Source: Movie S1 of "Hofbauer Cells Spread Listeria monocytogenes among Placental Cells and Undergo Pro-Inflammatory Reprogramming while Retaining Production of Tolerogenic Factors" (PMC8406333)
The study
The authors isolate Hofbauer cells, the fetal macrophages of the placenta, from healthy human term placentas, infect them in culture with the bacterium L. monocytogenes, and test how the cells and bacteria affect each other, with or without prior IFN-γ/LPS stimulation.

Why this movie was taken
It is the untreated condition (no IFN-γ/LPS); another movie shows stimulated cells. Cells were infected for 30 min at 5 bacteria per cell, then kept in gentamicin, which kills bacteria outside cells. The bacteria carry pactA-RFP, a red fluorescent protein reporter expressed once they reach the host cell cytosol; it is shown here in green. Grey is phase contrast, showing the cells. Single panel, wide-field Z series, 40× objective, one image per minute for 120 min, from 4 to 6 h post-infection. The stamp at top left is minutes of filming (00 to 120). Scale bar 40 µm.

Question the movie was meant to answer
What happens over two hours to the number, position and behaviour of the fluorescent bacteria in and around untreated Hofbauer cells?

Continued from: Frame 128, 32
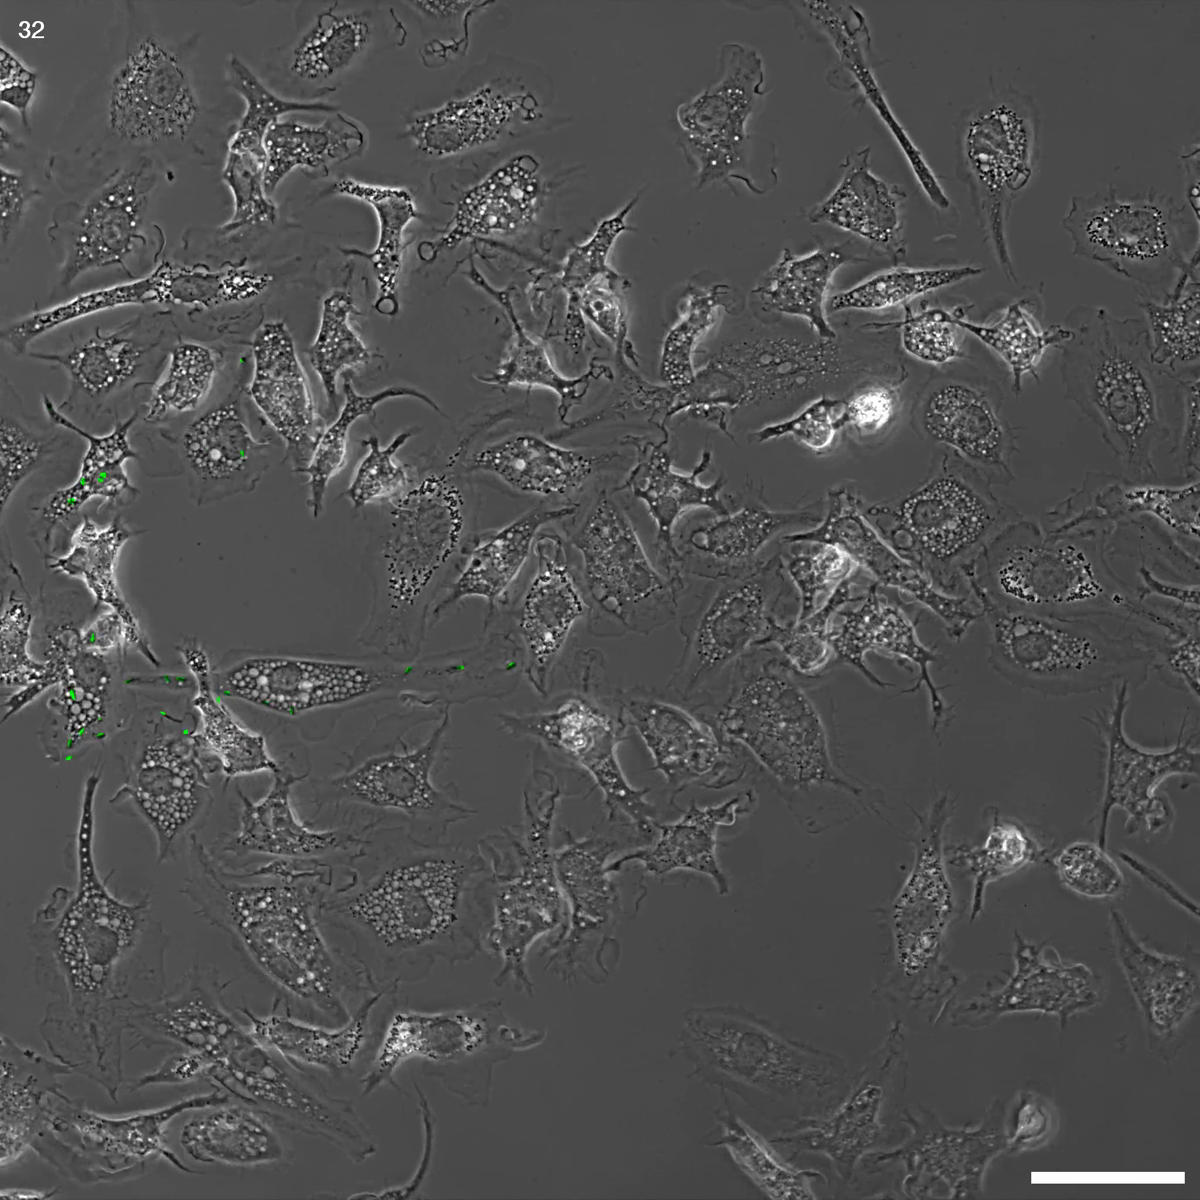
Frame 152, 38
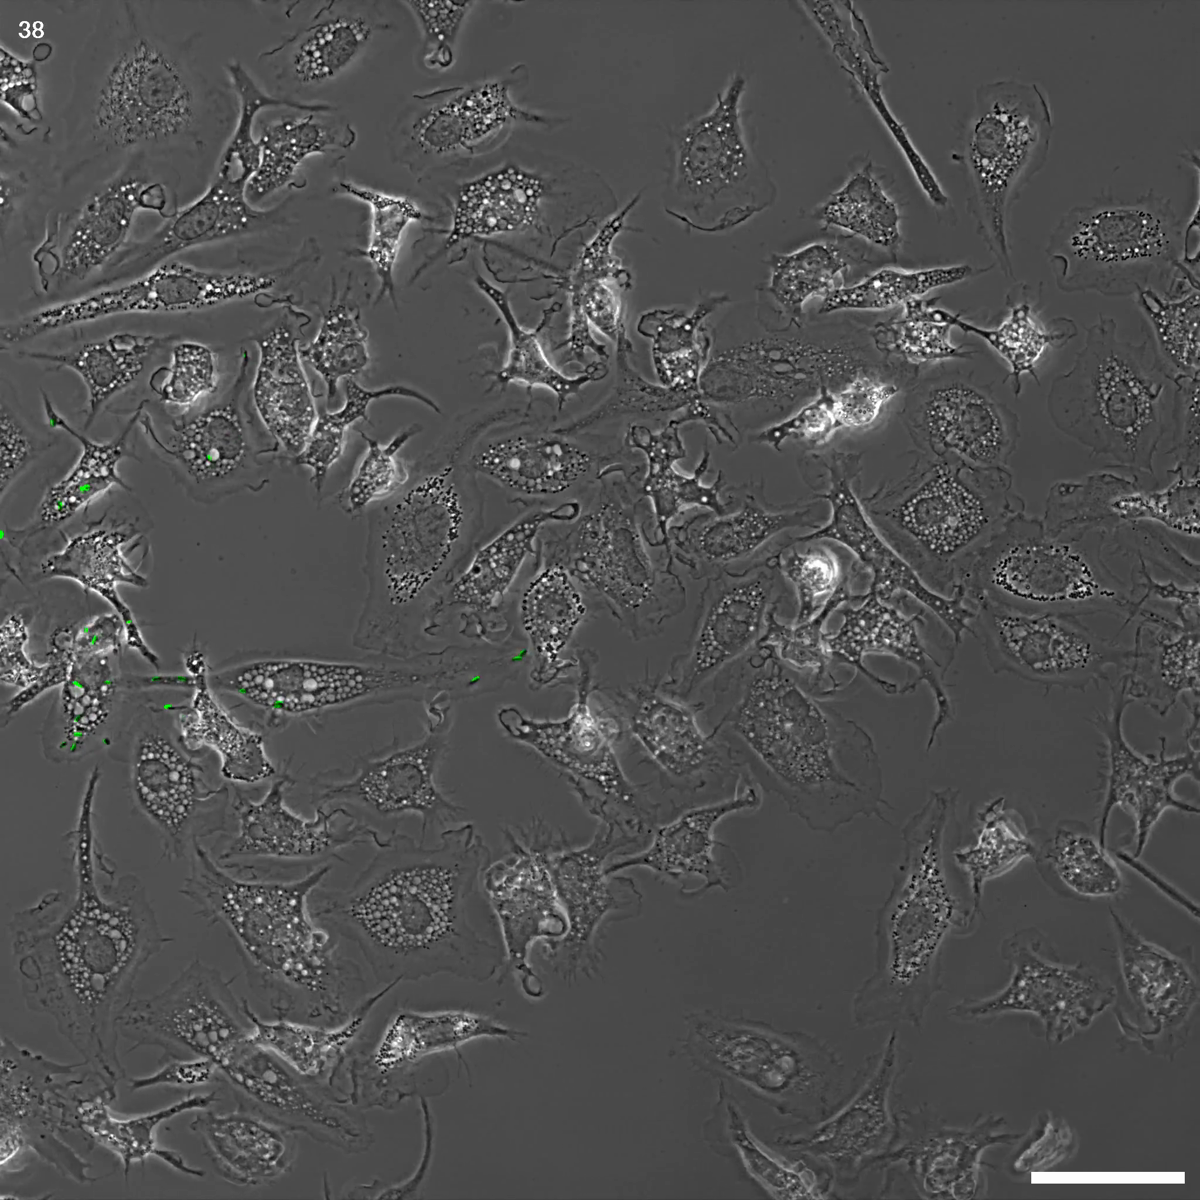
The elongated macrophage's cytosolic bacteria are now queuing at the far end of its tapering process, where forward motion meets resistance. The faster follower reaches the leader by 34-35; the pair then creeps less than 1 µm per minute beside the lamella's edge. The bacterium behind keeps travelling at about 3 µm per minute, so the cell's interior still supports movement. A membrane barrier probably stalls the pair, rather than a general loss of ActA-driven propulsion. The reporter-negative macrophage ruffles within several micrometres of them, but no transfer is visible.

The rear process may be delivering bacteria more successfully. Its leading rod resumes after a pause, covers about 4 µm from 34 to 36, reaches the vacuolated host's margin and is still there at 38, though entry is not resolved. The macrophage adjoining that host now carries two signals, from division or a second arrival. In the neighbour crossing the process, a rod lies within a large ruffle at 36-37, as if about to be engulfed; by 38 it is lost from view.

In the slender cell, signal is again at the upper process tip. Rods with curved dark strands also lie toward a cell at the field edge from 34. The large-vacuole host's bacterium is back near its vacuole. The vacuolated host shows more spots than at 32, so division is possible.

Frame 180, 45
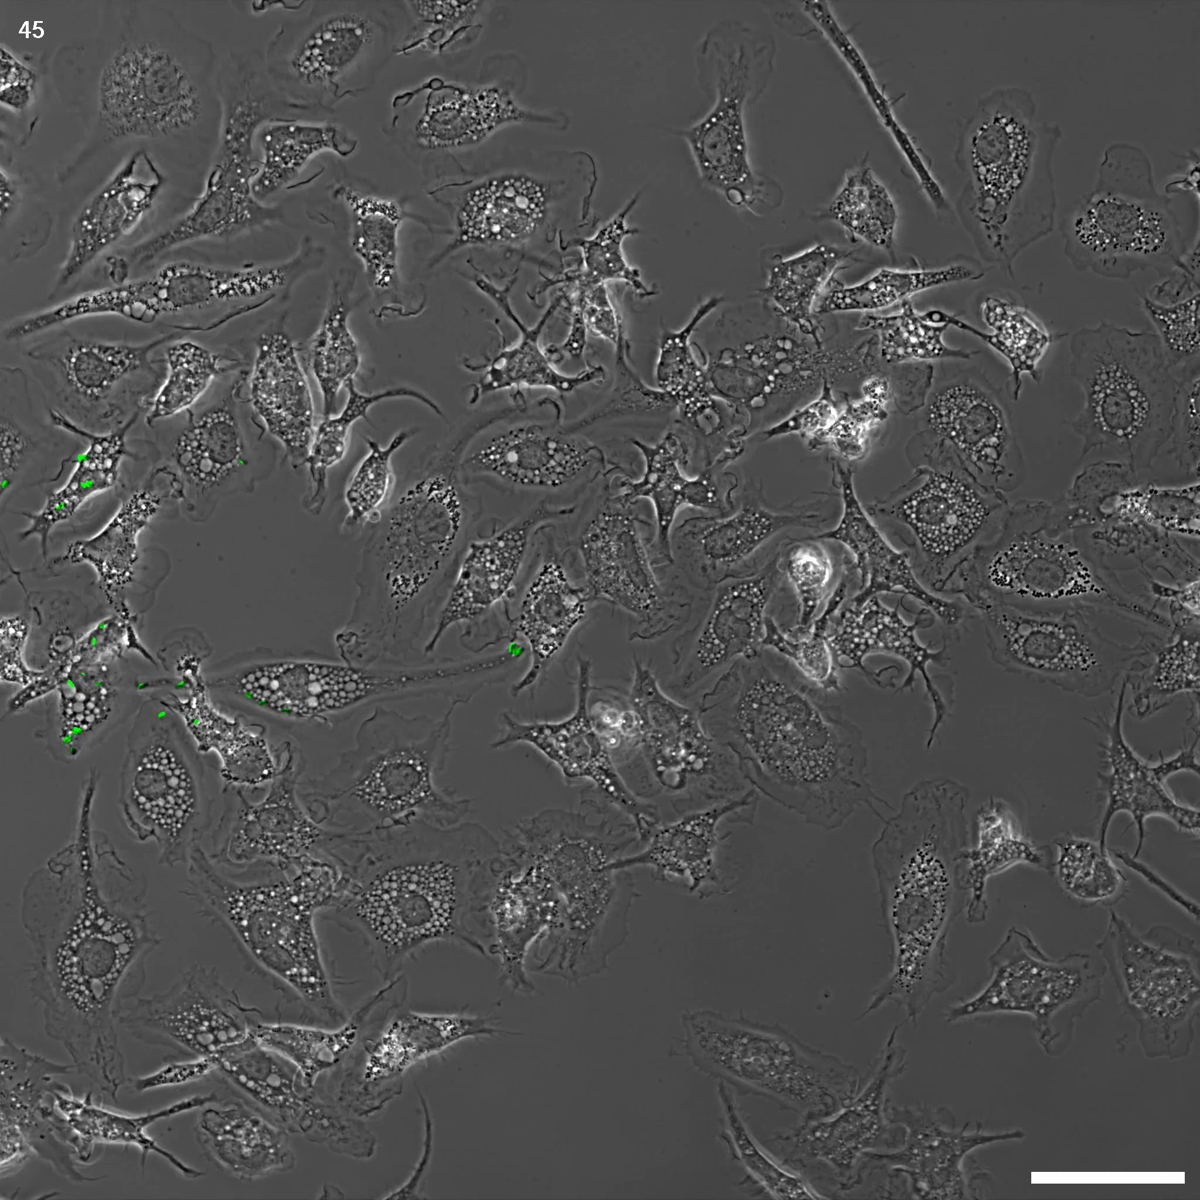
The macrophage crossing the elongated cell's rear process now seems to have taken up a bacterium. Signal lies in its ruffling edge at 39-42 and, as the ruffles subside, stays over the cell body at 43-45. Capture of a bacterium by an active ruffle, perhaps one delivered in a protrusion, fits best; an uptake vacuole is not resolved.

The elongated macrophage has meanwhile gathered its leading bacteria at one tip, where they meet a barrier they do not visibly cross. The third bacterium keeps advancing at about 3 µm per minute and joins the stalled pair by about 42, so propulsion continues right up to the barrier. The process narrows, and by 45 ends in a compact knob holding the cluster. Membrane tension probably confines them, or the host may be pulling in its edge around them. The reporter-negative macrophage repeatedly touches or comes very near this tip, but the bacteria stay on the donor's side.

The large-vacuole host's bacterium has moved to the cell's margin. The slender cell keeps several groups in its body, and signal now lies over a macrophage at the field edge. Reporter-positive area has risen by over half since the first ten minutes, partly in the vacuolated host's growing lower cluster, so division is now likely.

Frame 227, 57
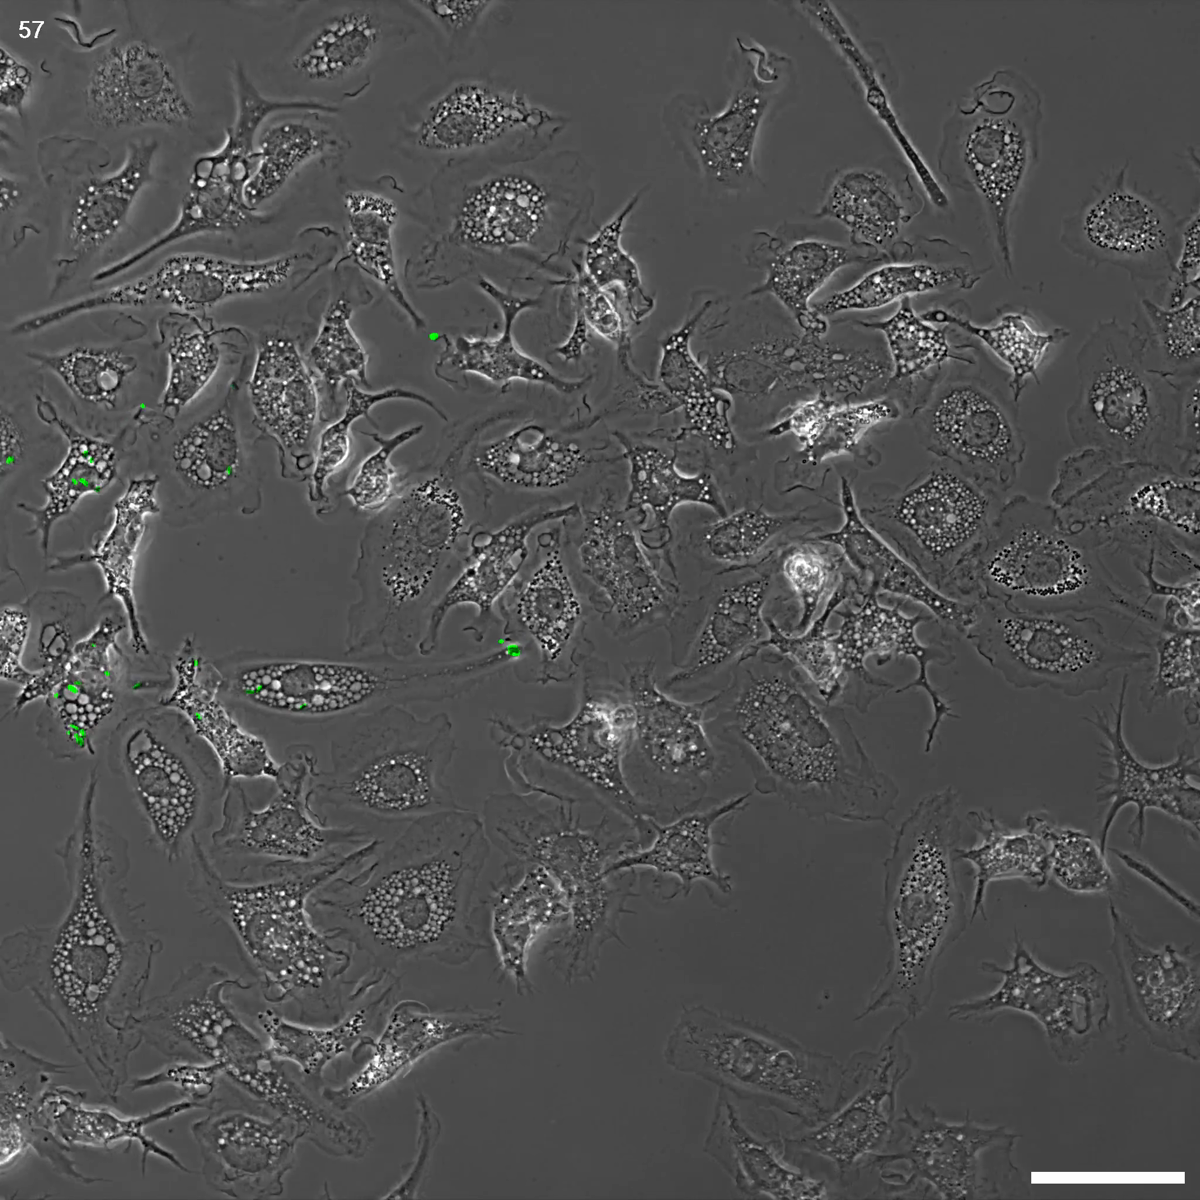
The elongated macrophage keeps delivering cytosolic bacteria to its process tip, which works as a trap: entry stays open while exit is resisted. Bacteria run along the process at 49-53, one covering about 10-13 µm per minute, two to three times faster than the first arrivals, and by 54 only the tip cluster remains. A path already opened, or stronger actin assembly, could explain the speed. The cluster stays against the reporter-negative macrophage's margin, without signal inside that neighbour, so prolonged contact alone has not produced clear transfer.

Spread proceeds elsewhere. The macrophage crossing the rear process keeps its bacterium over its body throughout, supporting real uptake. A rod leaves the slender cell at 54, trails a dark strand at 56 and approaches the macrophage above at 57.

At 57 a bright rod also appears between a trailing process and a branched macrophage, both previously signal-free. It lies roughly 60 µm from the nearest clearly infected cell, too far for actin propulsion in a minute; drift outside cells is likelier.

Reporter-positive area is now about double that of the first ten minutes. The vacuolated host's tightly packed lower cluster accounts for part of this, favouring multiplication over scattering alone.

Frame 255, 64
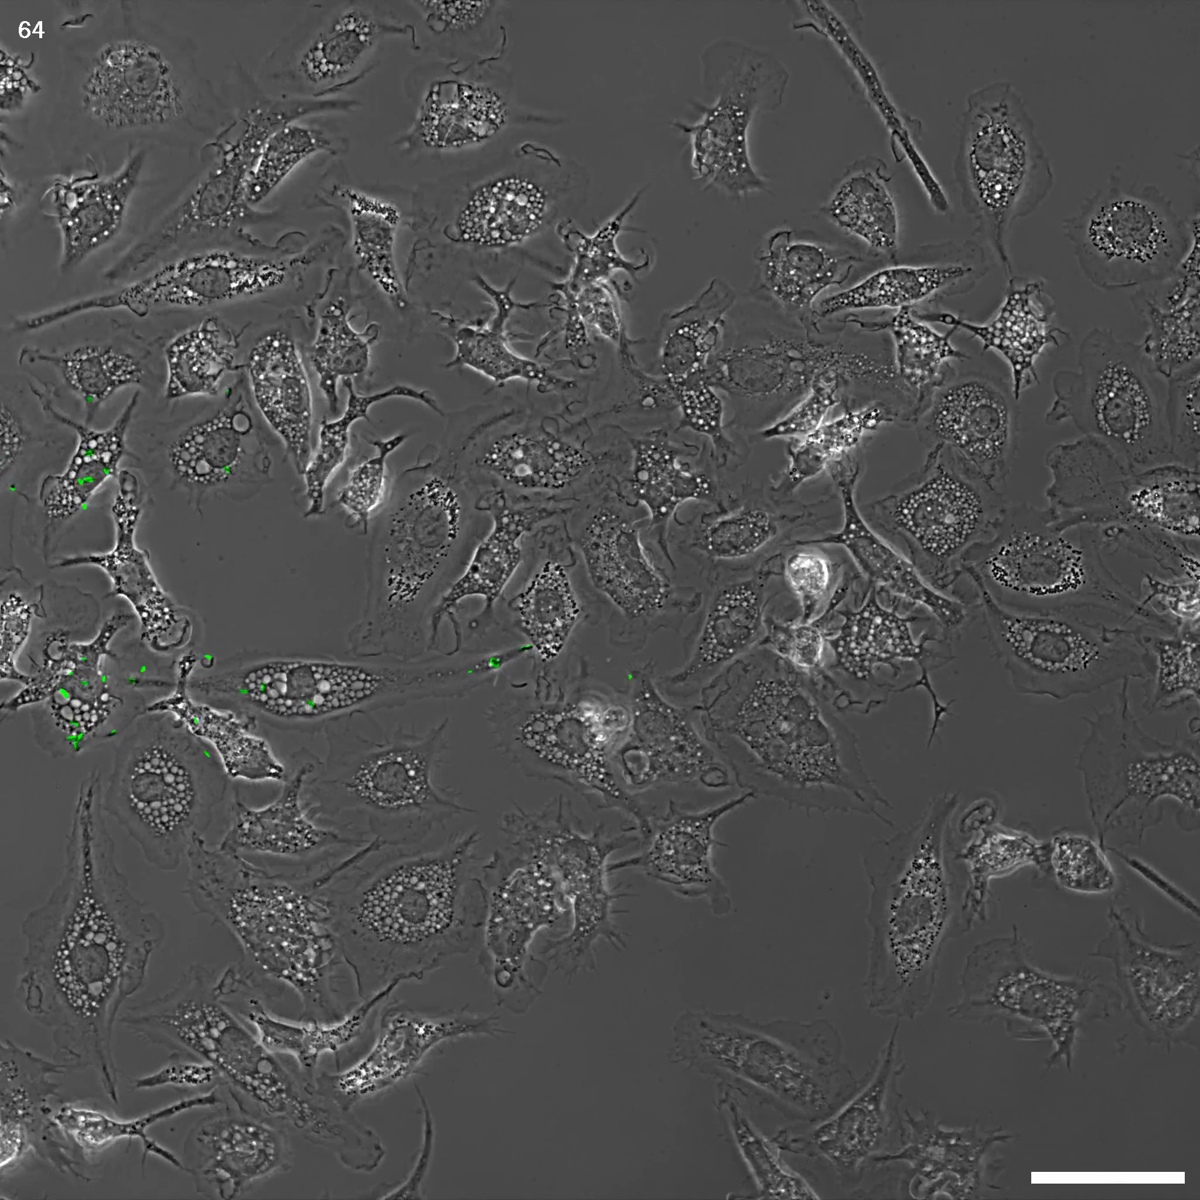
The elongated macrophage's tip trap is starting to leak. The bacterial cluster stays compact until about 60. From 61 signal separates on the side facing the reporter-negative macrophage, and by 64 a rod lies roughly 9 µm ahead of the remaining cluster, in a thin extension touching that cell's margin. Others leave sideways from 61, with a dark strand beside them, probably an actin tail. Protrusions pushed out by actin-propelled bacteria would explain both, but no signal is seen inside the neighbour.

The macrophage above the slender cell now seems to have received the rod that approached it at 57: signal is at its margin by 58-60 and stays fixed to its lower edge through 64. At the other neighbour's tip a bacterium moves off from 62, curling around on a tight dark loop.

The isolated rod near the branched macrophage reappears nearly 20 µm away at 59, and signals at 61, 63 and 64 continue the same course across the dish, at up to 30 µm per minute and past unrelated cells. This is drift of a free bacterium in the medium, not actin propulsion.

The vacuolated host's two clusters remain packed, so their enlargement at 57 lasts and division remains likely.

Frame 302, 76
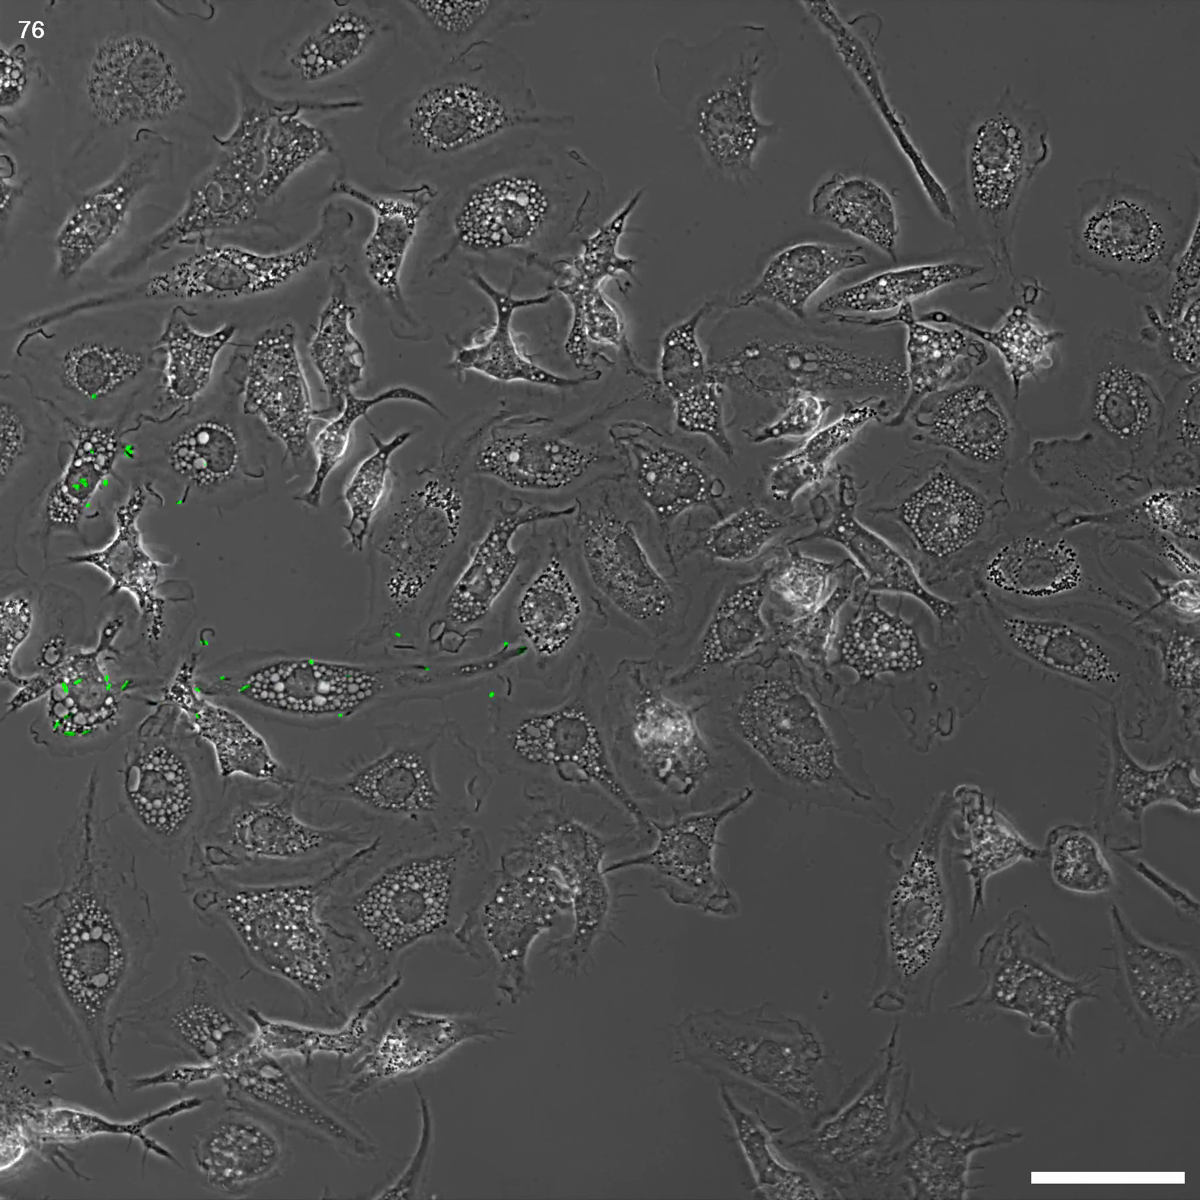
The elongated macrophage's tip trap has come undone: its cytosolic bacteria turn back or leave sideways more than they move into the cell ahead. From about 64 one runs back toward the cell body at roughly 5 µm per minute, and from 70 another at about 8, so the trap is not one-way. The cluster has broken up by 70-71. Others leave to either side, and from 67 several clearly trail dark, often curved strands. These are probably actin tails, some within membrane protrusions, so ActA-driven bacteria are reversing or veering into the membrane. The rod at the reporter-negative macrophage's margin never clearly enters it, so that candidate for spread has not matured.

The macrophage above the slender cell keeps its bacterium, which lies over the body by 68-69 and then at its lower edge, so infection there is now probable. Near the slender cell several rods gather just beyond the margin from 71. The large-vacuole host shows a protrusion, with signal at the end of a thin dark strand leaving its lower edge. The free rod drifts on and disappears after 73.

The vacuolated host's lower cluster loosens along its edge. Signals become more numerous while total reporter area holds steady, so this interval is mainly dispersal.

